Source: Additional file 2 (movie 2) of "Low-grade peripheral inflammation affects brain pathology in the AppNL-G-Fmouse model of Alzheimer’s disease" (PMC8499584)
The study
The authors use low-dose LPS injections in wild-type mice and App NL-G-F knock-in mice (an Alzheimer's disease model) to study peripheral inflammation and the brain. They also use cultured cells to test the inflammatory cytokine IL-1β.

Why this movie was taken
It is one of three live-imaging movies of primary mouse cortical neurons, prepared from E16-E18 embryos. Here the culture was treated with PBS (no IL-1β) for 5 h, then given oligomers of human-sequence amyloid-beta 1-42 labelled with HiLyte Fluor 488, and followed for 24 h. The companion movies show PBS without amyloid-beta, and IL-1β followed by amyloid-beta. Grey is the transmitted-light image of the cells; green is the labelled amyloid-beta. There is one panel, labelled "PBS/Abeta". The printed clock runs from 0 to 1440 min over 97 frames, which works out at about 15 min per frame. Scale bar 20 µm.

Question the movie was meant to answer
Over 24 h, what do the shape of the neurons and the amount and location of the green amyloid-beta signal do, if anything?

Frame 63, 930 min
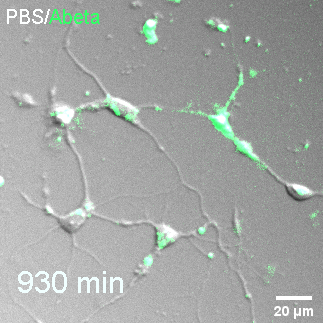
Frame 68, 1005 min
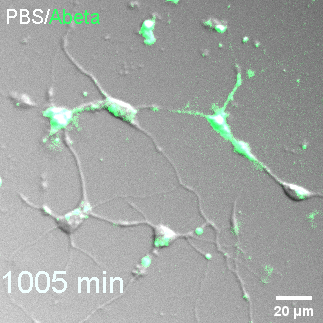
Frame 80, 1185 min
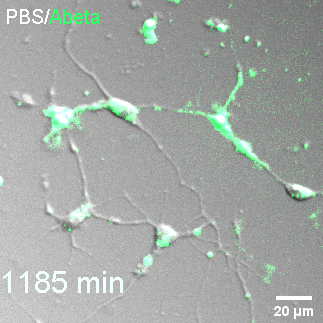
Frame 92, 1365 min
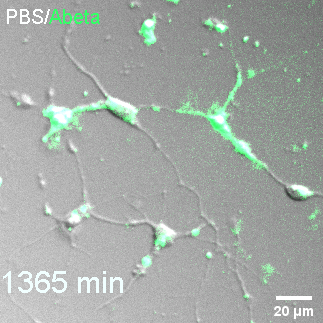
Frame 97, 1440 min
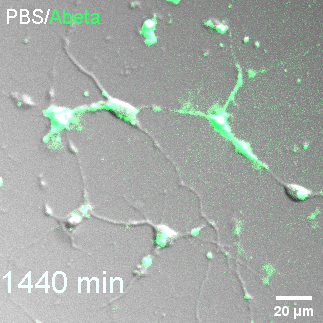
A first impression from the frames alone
Amyloid-beta redraws the paths of neurites that are no longer visible. Frames: at 0 min the triangular neuron's upper process continues upward, and a thin branch near its node runs outward to the side. Both are lost to view. From about 855-930 min dotted label rises along the former upward path, and in the last hours (about 1110 min on, clearer at 1365) a second dotted line follows roughly the old side branch. Inference: retracted or degenerated neurites leave membrane or adhesion residue that binds peptide hours later. Alternatively, very thin neurites persist below transmitted-light contrast.

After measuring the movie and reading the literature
Amyloid-beta lines mark neurites nearly lost from view
In one movie, two fine nerve-cell branches that had faded almost out of sight were later outlined by fluorescent amyloid-beta, because faint threads of the branches were still there, and many branches that had not faded picked up label as well.

First, what went against the finding. The "lost" neurites are not lost: averaging frames shows a faint relief ridge under both label lines to the end (side z=4.0, upper z=3.3). And faded neurites are not specially labelled. Of 20 segments traced in this movie, 3 of 6 that faded carried label above shifted controls, against 9 of 14 that did not fade. The IL-1beta movie gives 1 of 3 against 5 of 9. The segments were hand-chosen and the cut is uncorrected, but there is no sign of a preference. A membrane or viability reporter, the test that would decide, does not exist for these movies.

What stands is the geometry. Both named lines (2 of 2) lie on earlier neurite paths. The stage moves at most 0.2 px. The side branch, traced only from the first eight frames, ends at an excess of 0.63 SD, against at most 0.09 for displaced copies; the upper path ends at 0.31 against 0.24, or 0.73 against 0.28 when the trace is refitted. Chance, drift and bleed-through do not explain this.

The timing is less dramatic than reported. The side branch thins from the start and reaches its floor near frame 37; the upper process collapses over frames 34-46. Label is above chance by frames 33-48 and 49-56. The long apparent delay is partly display: weak green is cut to zero and a rising background lifts it over the cut.

The simplest biology is that these neurites thinned below single-frame visibility but stayed as threads, and gathered peptide as many neurites in the field did. That matches the reader's stated alternative rather than its lead inference. All three labelled faded segments belong to or join one triangular neuron, whose soma turns green at about 600 min. That neuron may be failing, but other, non-faded neurites gained label around then too, so thinning as the cause of labelling is untested. Detached retraction fibres cannot be told from attached threads in these images, so the residue idea remains possible.

The source paper reports Abeta near the soma, and its Fig. 9b shows strings of label beside processes without analysing them. The supplement's text adds nothing on this; its images could not be opened. The nearest opened work shows oligomers binding in puncta along neurites of some cultured neurons. What remains new is small: one field in which label outlines two neurites that transmitted light barely shows.

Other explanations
1. Detached residue or retraction fibres binding peptide (about 20%). For: exact retracing, dotted look, thinning before label. Against: a thread is still present, and non-faded neurites are labelled as often (9 of 14 versus 3 of 6). A retraction fibre would look the same in DIC, so it is not excluded.

2. Preferential binding to a failing neuron's thinned processes (about 12%; my earlier reading, now lowered). For: the triangular neuron's soma and processes become strongly green at about 600 min; the middle process gains label as it thins (0.56 to 1.24). Against: the counts above; one neuron only; the other part of the same middle axon, less thinned (relief ratio 0.75), has the highest excess of all, 1.60.

3. Display artefact as sole cause (about 2%): would not draw lines; shifted paths give none. It probably does shift the apparent onset.

4. Chance overlap, drift or bleed-through (about 1%): side branch 0.63 versus max 0.09; drift 0.2 px; no bleed-through.

Spread of label outwards from the node is compatible with any of these: label appears roughly near end first on the side branch (frames 41-48 on/off 0.190/0.093, 0.136/0.094, 0.071/0.063), but graded brightness would look the same.

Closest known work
NEAREST OPENED: PMC4229098 (passages). Same: Abeta oligomers bind as puncta along neurites of some but not all cultured neurons. Differs: fixed cells, short exposure, no fading of neurites followed over time.

PMC8499584 (source; passages, Methods, Figs 8-9 and supplement text opened): same assay; Abeta near soma and strings near processes. Differs: no link to faded neurites.

PMC11425970 (passages): Abeta colocalised with phosphatidylserine from dystrophic neurites. Relevant to the failing-neuron rival; phosphatidylserine is not tested here.

Not opened, abstracts only: PMC4067742 (live Abeta uptake by lifetime imaging), PMC8209480 (Abeta and neurite atrophy), PMC9786993 (retraction fibres and migrasomes).

LEFT AS NEW: only a live example, 2 named paths in one field, in which Abeta label outlines neurites that have fallen below transmitted-light visibility.

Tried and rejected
- My first reading, that label favours thinned neurites over intact ones: not supported once all traced segments were counted (main 3 of 6 faded versus 9 of 14 not; IL-1beta 1 of 3 versus 5 of 9).
- "Long intact neurite unlabelled": corrected; it is weakly labelled (0.15 and 0.29, just above the 95th percentiles 0.12 and 0.22).
- Negative segments: lower-right B (-0.19), horizontal thin (0.18, below 0.20), left far (-0.28), lower-left down (0.02), left cell down (0.19), left cell up (0.08), bottom thin (0.16), thick bipolar (-0.03).
- Lower-right A counts as labelled but debris patches cross it.
- Drift, bleed-through, display cut-off as sole cause: rejected.
- Limits of the count: segments chosen by hand, 95th-percentile cut not corrected for multiple tests, shifted copies not re-snapped, label clipped at left so negatives there are weak.
- Tests that cannot be run: membrane or viability reporter, adhesion or matrix stain, raw unclipped green.

